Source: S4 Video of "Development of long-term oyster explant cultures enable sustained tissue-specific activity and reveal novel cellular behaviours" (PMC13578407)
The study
The authors keep pieces of adult oyster tissue (heart, visceral mass, mantle, gill) in one basal medium (L-15 mixed with artificial seawater, 20 °C) and describe the tissues and the cells that come out of them.

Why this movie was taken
It is part of the live-cell description of haemocytes (oyster immune cells) in culture; the text also cites it for small fibroblast-like cells with thin dendrite-like projections ("Type II"). Single panel, live cells, apparently phase contrast; no stain or fluorescent marker is described, so colours report no label. An "i" and an asterisk mark cells in the first frame; their meaning is not given. Source tissue, culture age and scale bar length are not stated for this movie. No clock is printed. Manual time-lapses in the study were taken every 30 s, but whether this one was is unsure.

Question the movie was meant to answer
How do the haemocytes and neighbouring cells behave over time, in shape, internal content, attachment and contact with each other?

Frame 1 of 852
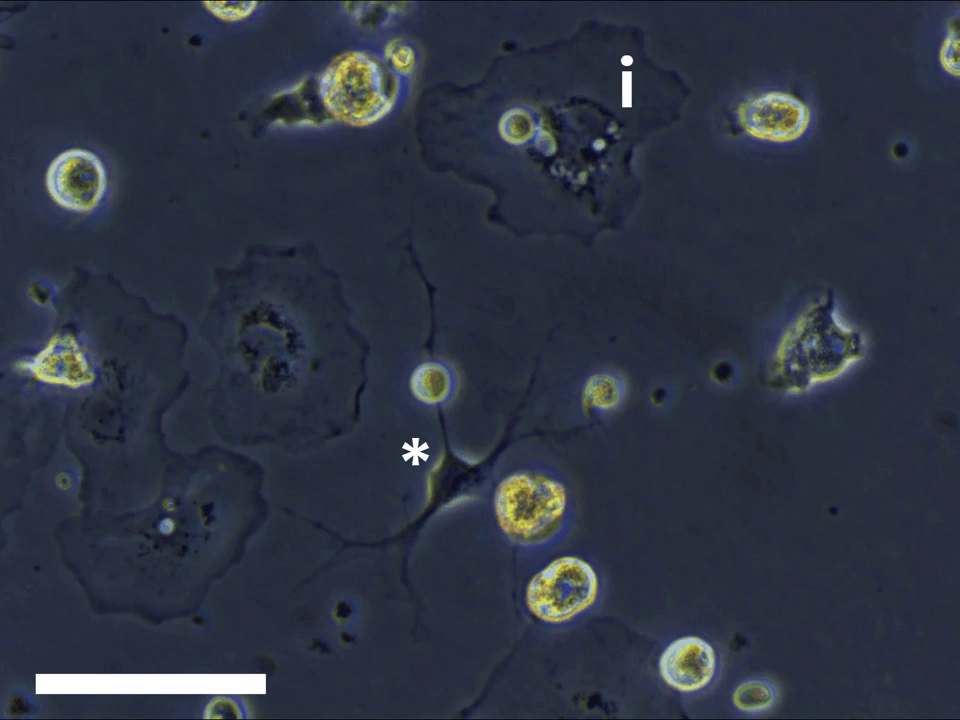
Haemocytes, the mobile immune cells of the oyster's open circulation, have probably left the explant and settled here alongside other tissue cells. In bivalves generally, they crawl into tissues, engulf particles and clump at wounds, using actin to push out thin lamellae and adhesion receptors to grip the substrate. The movie asks how such cells change shape, contents, grip and contacts in a simple medium with no vessel or tissue around them.

The population is already split by attachment. Several cells, including the one marked "i", are fully spread: a very thin, organelle-poor lamella with a scalloped margin surrounds a central zone packed with granules and vesicles, as expected of strongly adherent haemocytes. The cell at the asterisk instead has a compact, thicker body with long, branching processes, fitting the study's dendrite-bearing Type II cells, though shape alone cannot prove its lineage. Thick, rounded, phase-bright cells are poorly spread; they could be newly settled, detaching or dying. A few angular cells look partly spread or contracted.

Contacts already exist: two spread cells abut or overlap, and a small round body lies over "i" beside its granules. Whether it is being engulfed or merely resting there, one frame cannot tell.

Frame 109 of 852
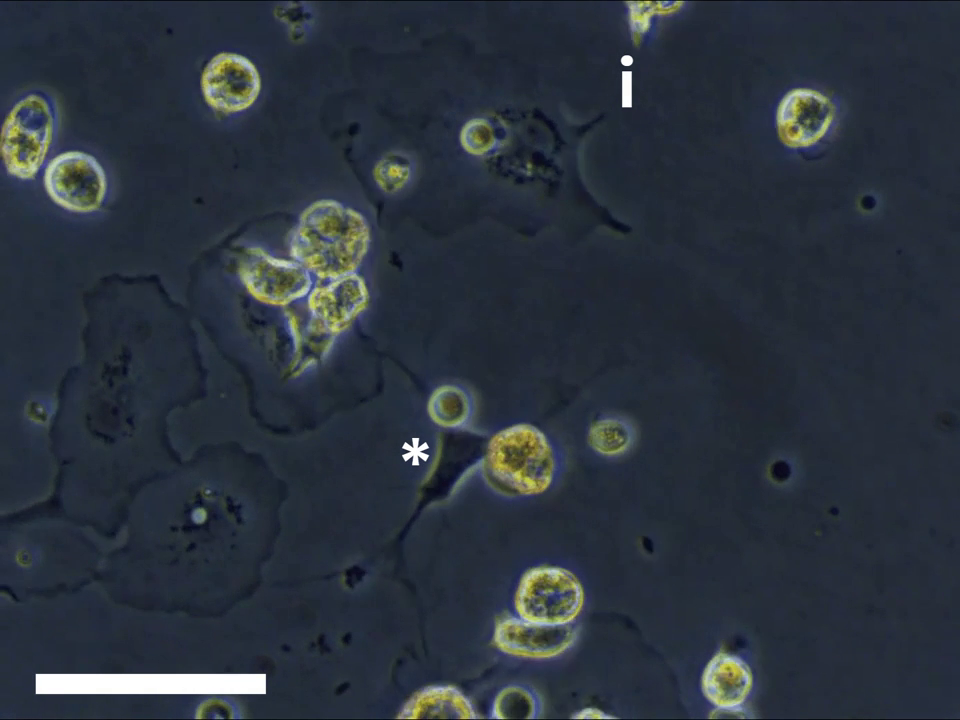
The haemocytes are sorting into travellers and anchored cells, and the travellers are starting to aggregate. A large rounded cell and its angular partner move together towards a spread neighbour, while another angular cell crosses open substrate, extends a process towards them and joins. Their clump now lies over the spread cell, whose lamella persists. This corrects my reading of the angular shape as merely partly spread or contracted: these cells were migrating, probably by actin protrusion and rear contraction. Elsewhere, bivalve haemocytes clump similarly at wounds; chance collision followed by adhesion could also explain this.

Cell "i" first draws its margin taut, then shifts away from its right side, leaving a concave edge between two pointed tips, as expected of contraction between remaining adhesions. The small round body travels with it, so it is probably attached, but engulfment is unproven. Its phase-bright vesicles fade while dark granules remain.

The asterisk cell shortens its upper process and broadens its body, and a large rounded cell now touches it.

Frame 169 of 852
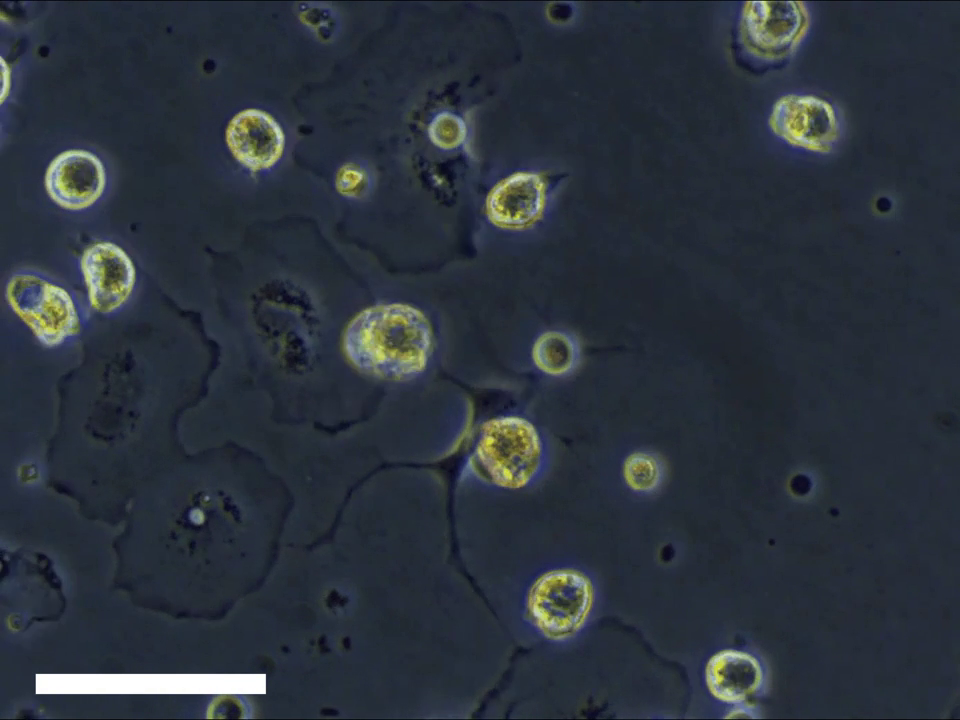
The haemocytes' contacts prove brief: the clump over the spread cell comes apart, so I read it too readily as the start of stable aggregation. One angular cell leaves first, ruffling its margin as it crawls away. A second touches the asterisk cell's upper process, then turns and climbs to the edge of "i". The elongated cell stays with the large rounded one until they appear as a single compact body; overlap, engulfment or fusion could explain that. Weak, reversible adhesion and repeated actin protrusion probably let these cells probe neighbours. The spread cell beneath keeps its lamella and granules, so being crawled over did not dislodge it.

The asterisk cell reshapes without travelling far. It lengthens two lower processes, and an upper one stays linked to the small round body as that moves away, but the link is no longer clear at the end. Its curved, taut side suggests tension between anchored tips, while the large rounded cell remains attached.

"i" re-spreads over its two-tipped edge, then contracts again into a smooth concave edge ending in one pointed tip. The visitor climbs onto that tip, and "i" spreads out once more as it moves off, with the round body still beside its granules. Whether the visitor influences the margin cannot be told from one coincidence.

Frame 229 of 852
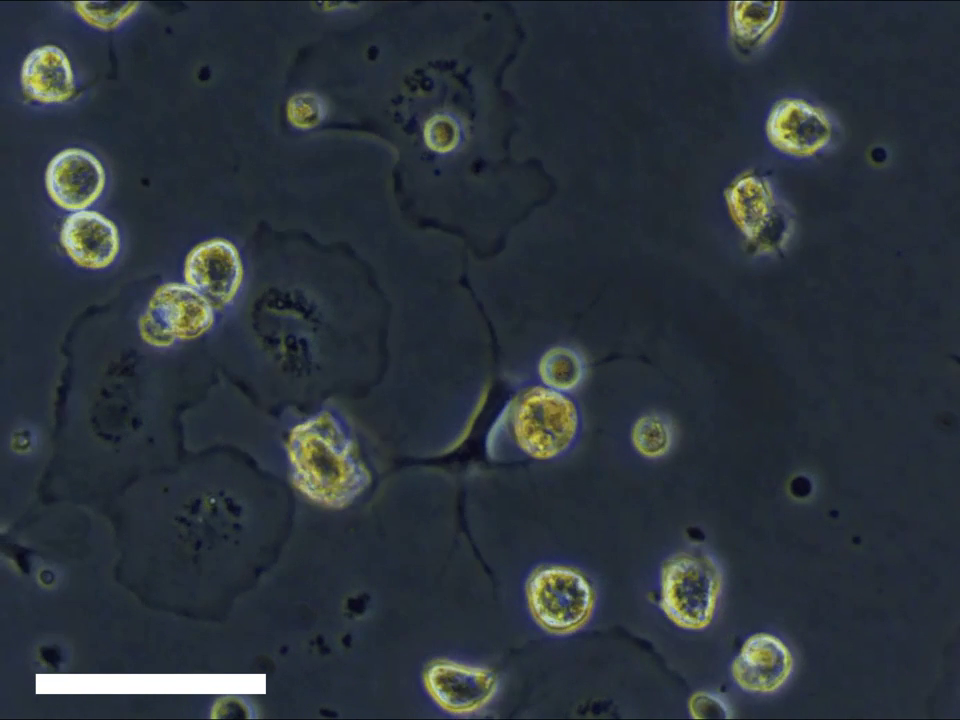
The haemocytes keep swapping partners, which supports brief, reversible adhesion. The cell at the edge of "i" crawls off behind a ruffled front. A rounded, phase-bright cell pushes out a small lamella, follows it and meets the vacuole-bearing traveller, whose former neighbour has joined another rounded cell. Rounded haemocytes here can therefore be motile and not merely detaching or dying.

The compact body leaves the spread cell and separates visibly into a large and a smaller cell before tightening again. This corrects my suggestion of fusion or complete engulfment: overlap or tight adhesion fits better.

The asterisk cell grows a long upper process towards "i" while its leftward process shortens and ends at that pair, probably redistributing tension among its anchors. The small round body again lies along one of its thin branches, so they had probably stayed linked.

"i" draws in one side to a concave edge while advancing a lobe opposite, keeping its round body. A neighbouring spread cell abruptly loses a bright inclusion but keeps its granules; release, dissolution or a particle drifting off could explain this.

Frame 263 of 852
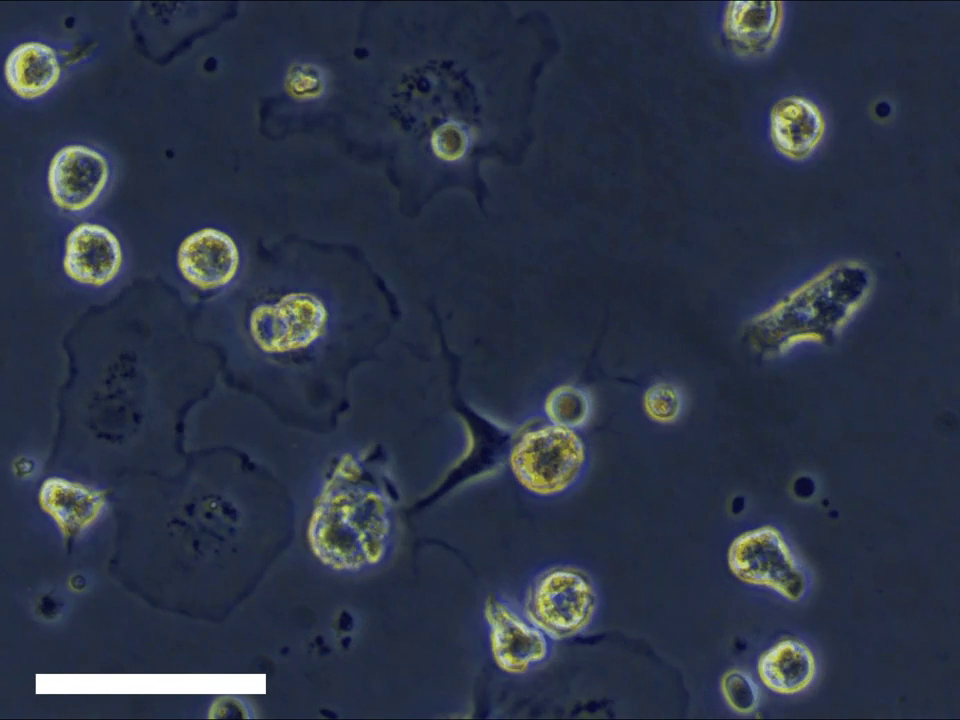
The haemocytes switch quickly between compact and spread states, so my split into travellers and anchored cells was too rigid. The cell that left "i" flattens into a broad, granular sheet and loses most of its bright halo, then narrows into an elongated body with a taut concave edge. Actin-driven spreading followed by contraction between adhesions probably explains this.

The vacuole-bearing traveller leaves its rounded partner, extends a front over the neighbouring spread cell, and rounds up above its granules, keeping the vacuole. The spread cell remains flat beneath it, so this looks like crawling rather than engulfment. The large-and-small pair opens, flattens on one side and closes again, still without clear fusion.

The asterisk cell draws up against its attached round cell. Its left and lower arms give way to one thick arm, with a slack thread nearby that is probably a remnant of the lower process. "i" withdraws its newly advanced lobe and extends on the opposite side, keeping its round body.

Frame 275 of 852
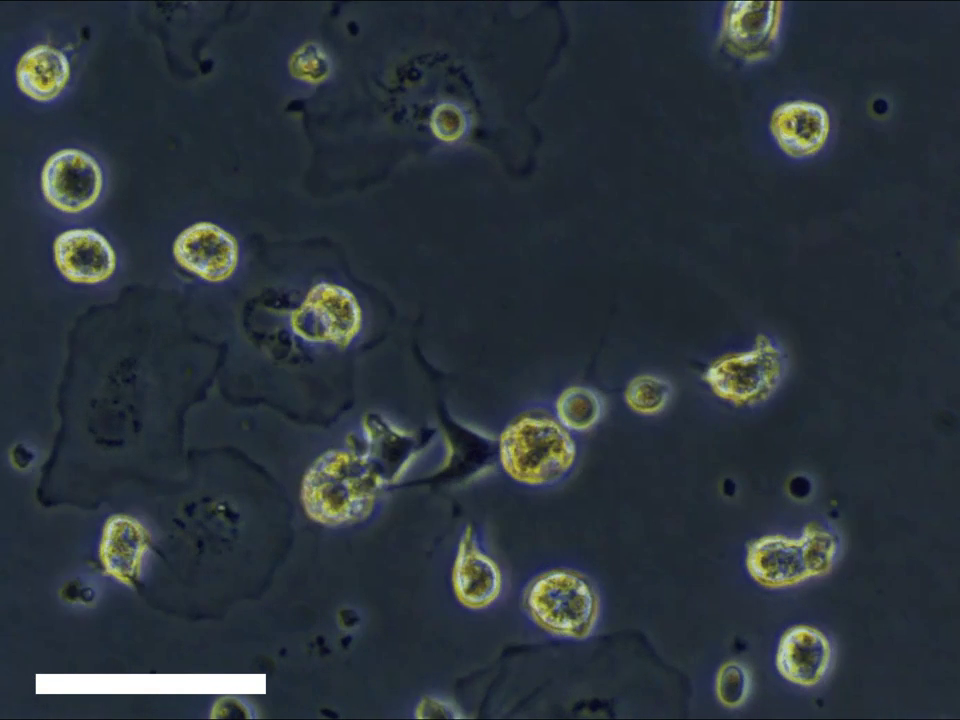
The haemocytes keep breaking and remaking contacts, and the large-and-small pair now shows that it is two cells joined by adhesion. The smaller partner flattens into a dark, angular sheet and reaches the asterisk cell's lower arm, while the larger stays rounded at its rear. Taut edges on both sides suggest contraction between adhesions, though a pull between the two cells is only a guess.

The vacuole-bearing traveller slides off the spread cell's granules, which reappear undisturbed, supporting crawling over engulfment. A tapered haemocyte leaves its rounded partner, rounds up, then points a narrow tip towards the asterisk cell. The elongated cell quickly shortens into a compact, ruffled body with small spikes, probably by actomyosin contraction, and approaches the small cell near the asterisk cell's thin branches. Another haemocyte pushes out a bulb behind a narrow neck; a protrusion is likelier than division on this evidence.

"i" pulls in its side arm and fills its notched lower edge, keeping its round body.

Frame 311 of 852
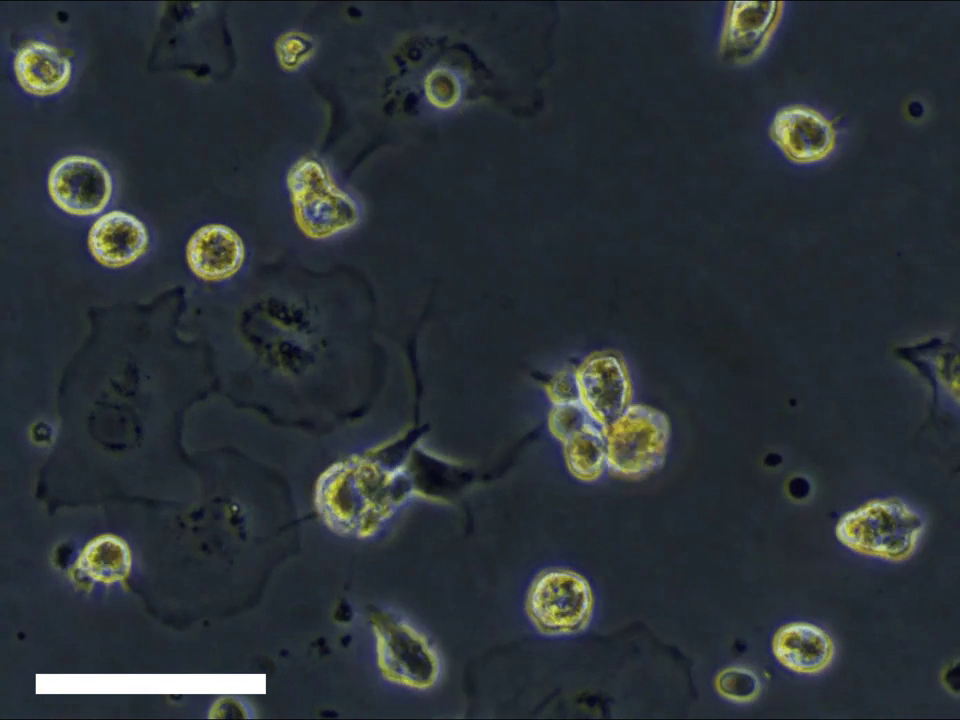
The haemocytes now build a compact cluster of at least five cells, the clearest aggregation so far, though earlier contacts warn that it may not last. The tapered cell meets the large rounded cell beside the asterisk cell, which then leaves its long-standing anchor with the newcomer attached. The ruffled cell and two small round cells join them. The ruffled cell briefly flattens against the group, then rounds up. Boundaries remain visible, so adhesion fits better than fusion; a pull by the newcomer or a weakened grip could explain the detachment.

The asterisk cell's body and right arm thin into a process pointing at the cluster, as if drawn out by the departing cell, while its angular neighbour shortens and brings the other large rounded cell against it.

The vacuole-bearing traveller crawls off the intact spread cell to "i", whose nearby margin withdraws into taut arms, probably by contraction between adhesions. "i" keeps its round body. The necked cell absorbs its bulb and crawls away whole, supporting protrusion over division.

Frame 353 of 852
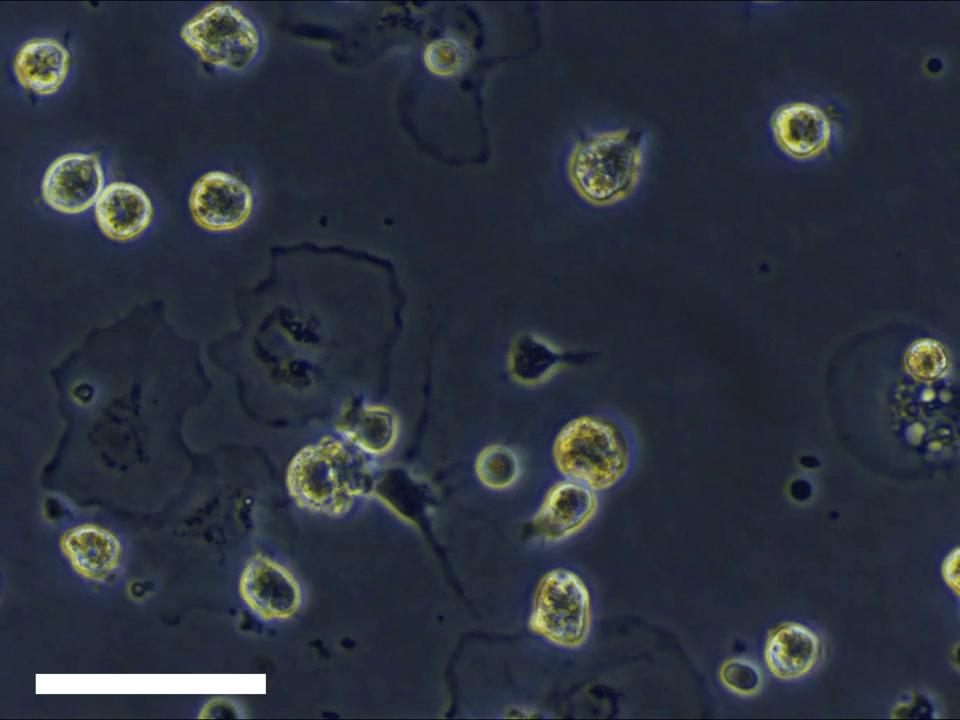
The haemocytes dissolve their five-cell cluster, so it was another brief contact rather than lasting aggregation. The ruffled cell lets go first and crawls away tapered, its narrow tip leading, then rounds up. The spiky small cell flattens into a dark, angular form and later extends a thin process. The newcomer stays on the large rounded cell while growing a tail, and the small round cell is left alone. Local actin protrusion probably overcomes weak adhesion.

The asterisk cell withdraws its arm towards the former cluster and lengthens a lower process, perhaps redistributing tension once that contact is lost. Its angular neighbour seems to shift around the large rounded cell and round up.

The vacuole-bearing traveller leaves "i", which narrows into a side arm, then pushes out a new broad lobe, keeping its round body.

A vesicle-filled haemocyte at the edge of view shows a full spreading event. It is angular at first, contracts to a compact, bright-edged body with a round cell on it, and then pushes a smooth circular lamella outward from its vesicles in the last few exposures. Rapid actin-driven spreading fits this better than drifting into view already spread.

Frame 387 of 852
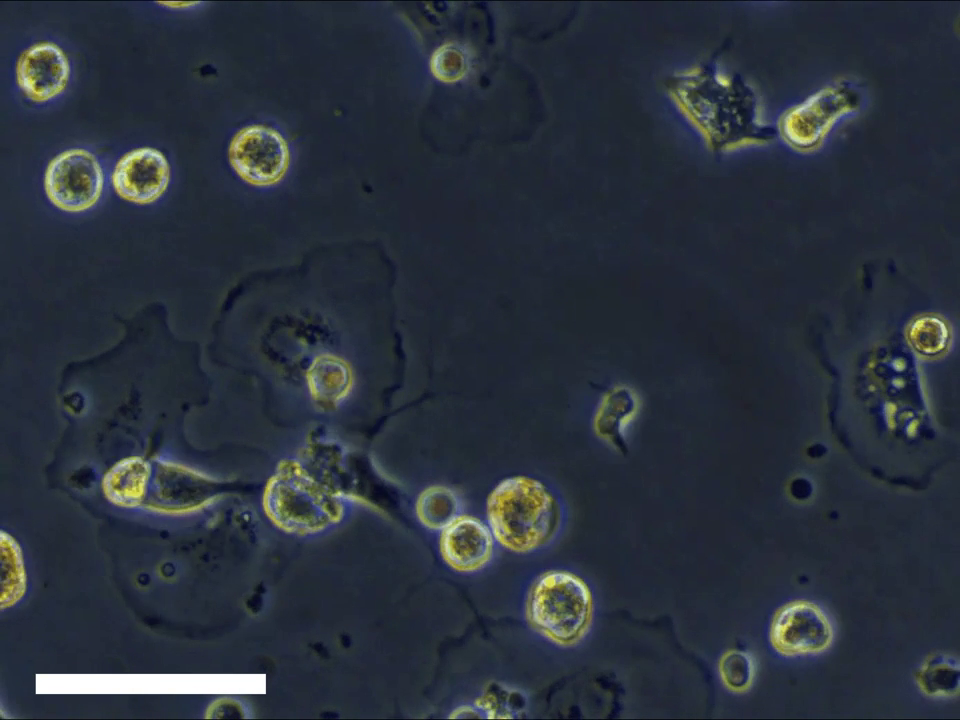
The haemocytes again make contacts and break them, and one separation shows how such contacts end. The asterisk cell's small neighbour leaves the large rounded cell and crawls over the spread cell to its granules. It is then drawn into a spindle with a thin thread reaching back to the large cell. When the thread is no longer visible, the small cell rounds up, so it was probably an adhesive tether under tension. The large cell flattens and creases, pushing a ruffled, granular lobe along the asterisk cell, whose upper process kinks and branches.

Two haemocytes meet over the spread cells at lower left, and one stretches a tapered tail to that large cell. The ruffled traveller flattens into an angular sheet whose tip meets an elongated neighbour. Another rounded cell pinches into two lobes, then becomes whole again, so this was contraction, not completed division.

The vesicle-filled cell loses its circular lamella for an elongated form with a concave edge, so even broad spreading is reversible. "i" replaces its narrow lobe with a rounder one.

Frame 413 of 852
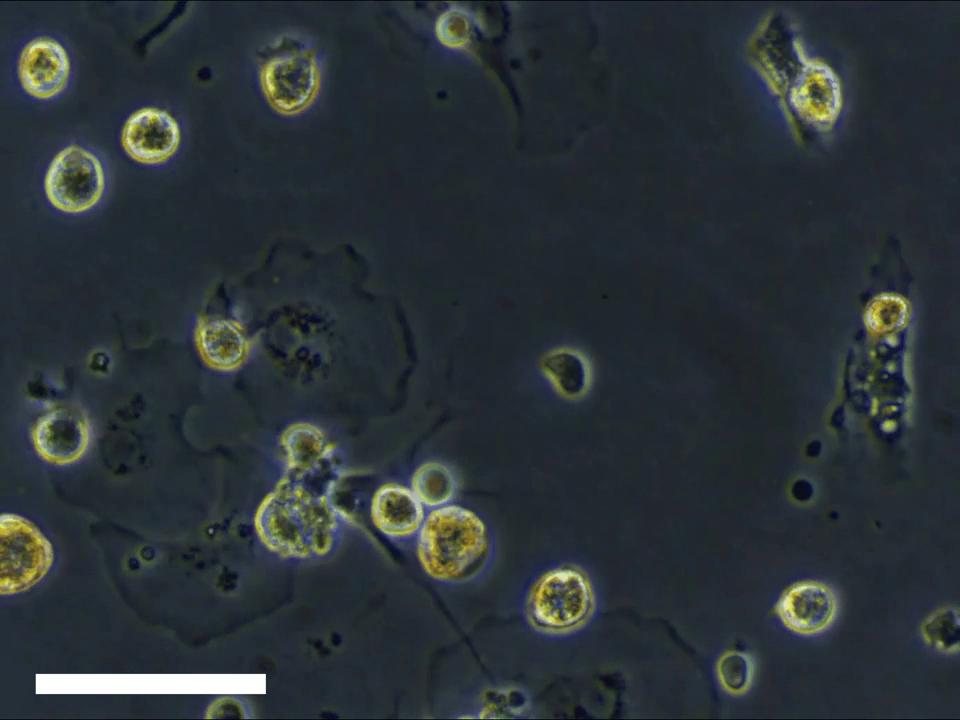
The haemocytes use two ways of moving apart here: crawling behind a protruding front, and recoiling from an old attachment. At lower left, one partner pulls free and crosses the spread cell behind a spiky, ruffled front, reaching the next spread cell's granules. The spindle it leaves abruptly loses its tail to the large cell, rounds up and moves the opposite way. Actin protrusion probably drives the first, and contraction after tail release the second. The spread cells keep their granules.

The small cell on the upper spread cell crawls back and rejoins the large cell's lobed side, so losing its thread did not end that partnership. The three-cell group shifts until one member meets the asterisk cell, whose body narrows as its lower process becomes long and straight, probably under tension.

The vesicle-filled cell narrows further into a spindle, with its vesicles crowded along the axis and a round cell against it. "i" forms a narrow dark arm within its thinning lobe. The angular traveller and its neighbour slide side by side without merging.

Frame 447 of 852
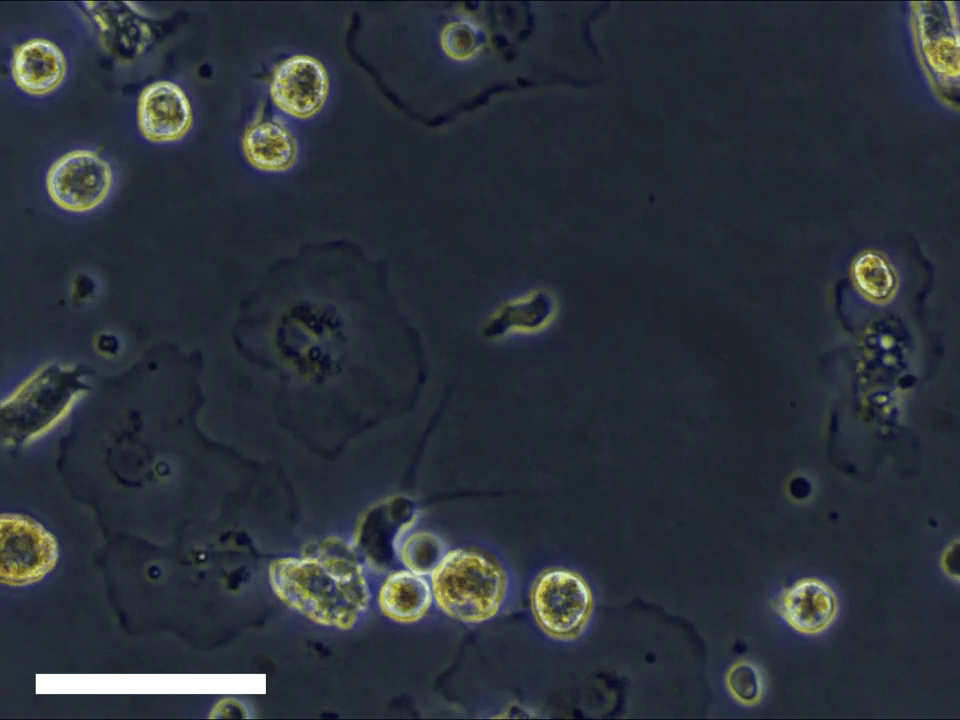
The haemocytes and the asterisk cell now remodel by giving up one anchor and pulling towards those that remain. The asterisk cell keeps its long lower process at first, then loses it abruptly. Its body shortens and shifts towards two straight processes on the opposite side, as expected when tension is released on one side. The three-cell group stays beside it, so contact survives the change.

The small cell moves into the large lobed cell's outline and can no longer be told apart. Overlap, tight adhesion or engulfment could explain this, and their earlier separations argue against assuming fusion. The combined body then tapers to a point.

The haemocyte at the upper spread cell crawls off behind a spiky front, its tail releases, and it meets a rounded cell. The spread cell keeps its granules and re-extends its margin there.

"i" broadens its narrow arm into a wide lobe, and the vesicle-filled spindle re-forms thin lamellae around its central vesicles, so narrowing was reversible in both. A rounded left-hand cell flattens, then elongates.

